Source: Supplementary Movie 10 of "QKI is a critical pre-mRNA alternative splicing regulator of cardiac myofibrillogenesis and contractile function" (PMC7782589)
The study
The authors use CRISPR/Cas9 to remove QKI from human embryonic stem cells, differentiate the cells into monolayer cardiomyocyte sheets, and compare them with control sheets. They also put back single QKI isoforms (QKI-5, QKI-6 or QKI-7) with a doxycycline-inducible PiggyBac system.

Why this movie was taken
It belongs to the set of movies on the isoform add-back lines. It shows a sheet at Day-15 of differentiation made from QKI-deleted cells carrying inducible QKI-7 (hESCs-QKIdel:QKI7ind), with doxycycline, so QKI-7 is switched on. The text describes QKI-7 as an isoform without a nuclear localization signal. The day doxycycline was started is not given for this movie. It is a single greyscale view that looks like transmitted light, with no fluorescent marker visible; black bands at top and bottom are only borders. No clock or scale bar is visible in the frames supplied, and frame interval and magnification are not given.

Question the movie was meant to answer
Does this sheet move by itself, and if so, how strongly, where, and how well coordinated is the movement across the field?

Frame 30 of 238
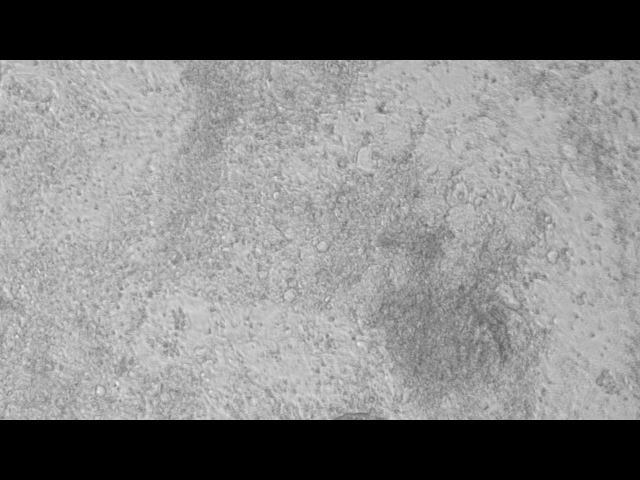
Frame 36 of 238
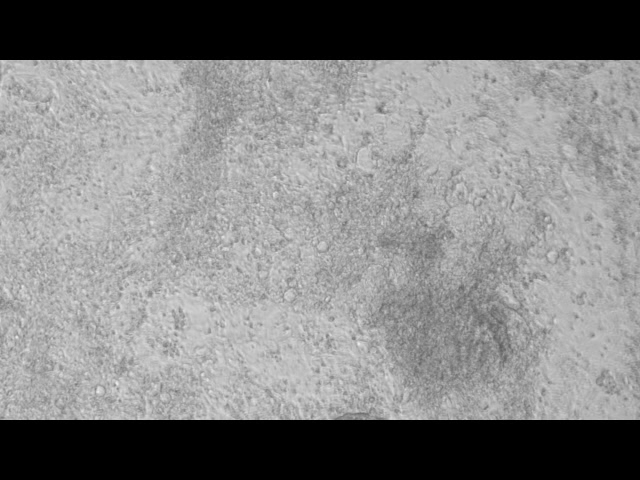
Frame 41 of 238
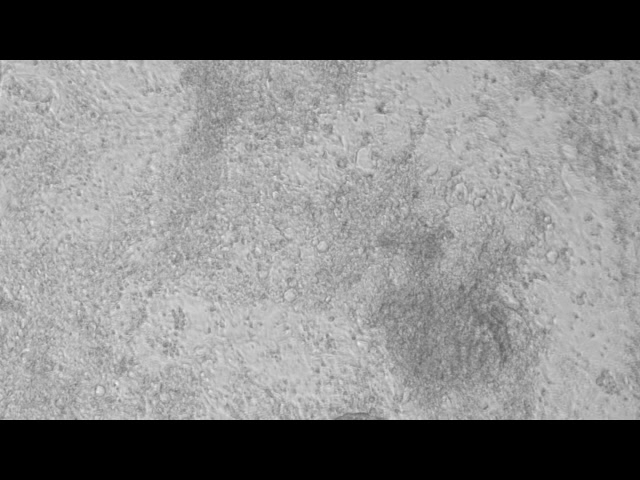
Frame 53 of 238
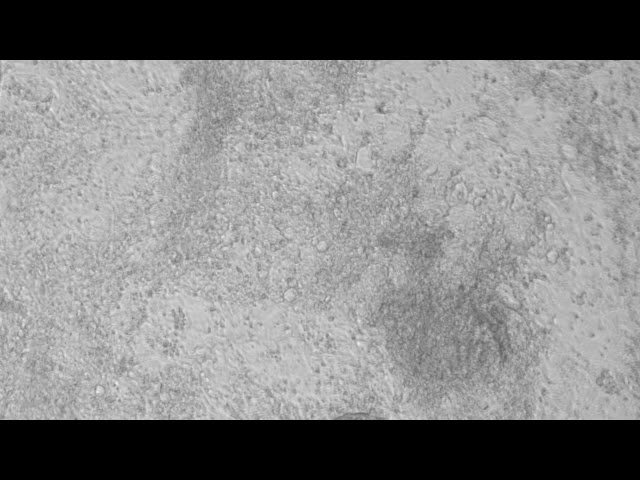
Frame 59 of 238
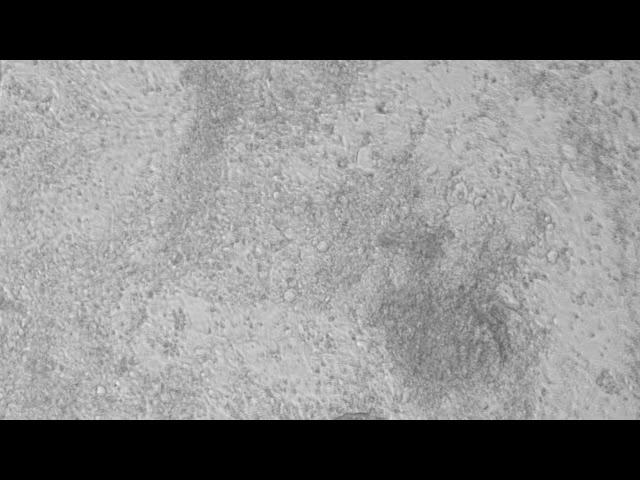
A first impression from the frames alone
The large patch starts late yet releases first in all three beats, and the ridge peaks as the patch lets go. Seen (motion measurements in the notes; too small to judge by eye in the contact sheets): the patch joins about 4 to 6 frames after the cells beyond the ridge. It is half released at about frames 46, 117 and 195, while the ridge is half released at about 55, 127 and 204. From each onset (about 29, 99, 178), the patch releases after 17 to 18 frames and the ridge after 26 to 28. In the first two beats the ridge is most shortened while the patch goes slack. Known: coupled heart cells can differ in action potential and calcium transient length, and a weaker segment in series can be re-stretched by a stronger one. Inference: either the patch's myocytes have shorter contractions, or force is handed over and the ridge pulls the patch back out. The near-constant delay argues for a fixed property of the tissue and not for chance. The background does not predict such a split in an isoform add-back sheet.

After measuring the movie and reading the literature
One beating patch lets go before its neighbour
In one sheet of heart cells lacking normal QKI, a dense patch let go about ten video frames before a stronger dense band in all three recorded beats, and on average ended up slightly stretched while that band was still contracted.

Tests that are missing come first. There is no calcium, voltage, myosin-block or cutting experiment, no second QKI7 movie, and control sheets moved too much to compare. The mechanism is therefore untested, and what follows counts three beats in one field.

Neighbouring areas of this sheet do not let go together. I measured local area change, because the patch's motion rotates in each beat and its displacement returns on one axis while peaking on the other. The file is also heavily compressed, with full refreshes about every 12 frames.

The central claim survives in 3 of 3 beats. The dense patch is half released at about frames 46, 115 and 195, the ridge at 56, 128 and 205. Keyframes alone show the full order in two beats. On average the patch then lengthens 0.2 to 0.3% past rest while the ridge is at its shortest. Resting scatter was 0.03% and synthetic warps of this size were recovered. The overshoot is patchy: window medians are 0.07 to 0.23%, many windows show none, and few small tiles pass 0.2%.

Two parts fail. Patch and ridge begin within 0 to 2 frames of one another; the patch trails only the left-hand cells, by 0 to 3. And the patch is not first: a spot on the left releases at about 35, 107 and 181, then is stretched more strongly.

I favour early loss of force in the patch, with stronger tissue taking up the slack. As the patch lengthens, the clearing between patch and ridge becomes less stretched, the opposite of a growing pull. The overshoot does need an outside pull; its timing points to the ridge, but that is inference, and tissue beside the patch also shortens further just before.

Shorten-then-stretch areas appear weakly in QKI5ind without Dox, and apparently in QKI6ind and H1-8, whose baselines are doubtful. Rough comparisons did not set the QKI-deleted sheets apart as less uniform. Nothing links the pattern to QKI-7.

The paper calls this sheet 'weak and asynchronized' and shows no regional timing in the passages and figures I examined. The nearest work reports early central relaxation with suspected passive stretch; rigidly attached monolayers also show multiphasic motion, modelled as mixed shortening and elongation, and hESC-derived clusters hold areas of different action potential duration. This is a repeatable example of a known behaviour, of modest interest.

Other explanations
1. The ridge actively pulls the patch out although it would otherwise hold longer (about 0.15). For: overshoot coincides with the ridge peak. Against: the bridge slackens while the patch lengthens, 3 of 3 beats. Only one route of pull was measured, so not excluded.
2. Local handover inside the patch complex (about 0.15 as main cause; likely a contributor). For: the band just above the patch deepens from -0.76 at frame 41 to -1.12 at 47 as the patch weakens, likewise in beats 2 and 3. Against: that band is itself lengthening when the overshoot appears (-0.66 at 49, -0.54 at 121, -0.73 at 197).
3. Codec, focus or tracking artefact (about 0.05; higher for the small overshoot than for the release order). Against: keyframe-only order, synthetic warps, three repeats, nearly constant brightness in the patch. Sharpness does rise about 8% at some keyframes (34.6 to 37.2), but it rises alike in the ridge, so it looks like frame encoding and not local focus.
4. Slow conduction alone: a shifted copy of one time course. Against: patch and ridge start together by strain yet release 10-13 frames apart.
5. Caused by QKI-7: no support. Similar areas appear in at least one other QKI-deleted sheet, and there is no uninduced QKI7 movie.

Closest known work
NEAREST: PMC7511828 (opened): in iPSC heart-cell sheets relaxation starts in a central area and spreads outward, and the authors suggest the central region 'may be passively stretched'. Same: early-relaxing area with suspected passive stretch. Left as new: only a measured small overshoot past rest, timed against a stronger band, in a QKI-deleted sheet.
PMC9299844 (opened): iPSC heart-cell monolayers on rigid plastic or glass show region-dependent multiphasic motion despite near-identical action potentials; a model of cells in series with unequal calcium gives 'a distinct pattern of both shortening and elongation'. Differs: small groups of cells, no QKI, motion and not area strain.
PMC4700458 (opened): hESC-heart-cell clusters hold distinct areas of long or short action potentials; a possible cause of fixed local durations, no mechanics.
PMC10716988 (opened): early shortening then systolic rebound stretch in dyssynchronous ventricles; whole organ, due to delayed activation.
PMC6895104 (opened): strain and synchrony maps of beating cultures; method precedent.
PMC10202634 (abstract only): QKI shapes contractile function in mouse heart muscle cells.

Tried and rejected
Single-axis displacement timing: rejected because patch motion rotates in the beat. Cross-movie comparisons were rejected, and they did not favour a QKI effect: the pairwise strain correlation was 0.71 here, 0.82 in QKI5ind without Dox, 0.63 in QKI6ind, 0.58 in H1-8, but only 0.09 and 0.03 in the sheets called synchronized, H1 and QKI5ind+Dox; the share of contracting tiles stretched while others contracted was highest in rescued QKI5ind+Dox, 0.58, against 0.42 here. Large motion and uncertain rest frames make both unreliable. A full-resolution flow run gave no movie output. In a check, tiles biphasic in every beat: main 4.5%, QKI5ind without Dox 1.0%, QKI6ind 13.9%, H1-8 16.0% (chance 0.5% or less if tiles were independent, which they are not). Rest scatter was 0.19% in main, 0.08, 0.55 and 0.26% in the others, against a +0.2% threshold, and a wrong baseline would repeat in every beat, so the last two are only suggestive.

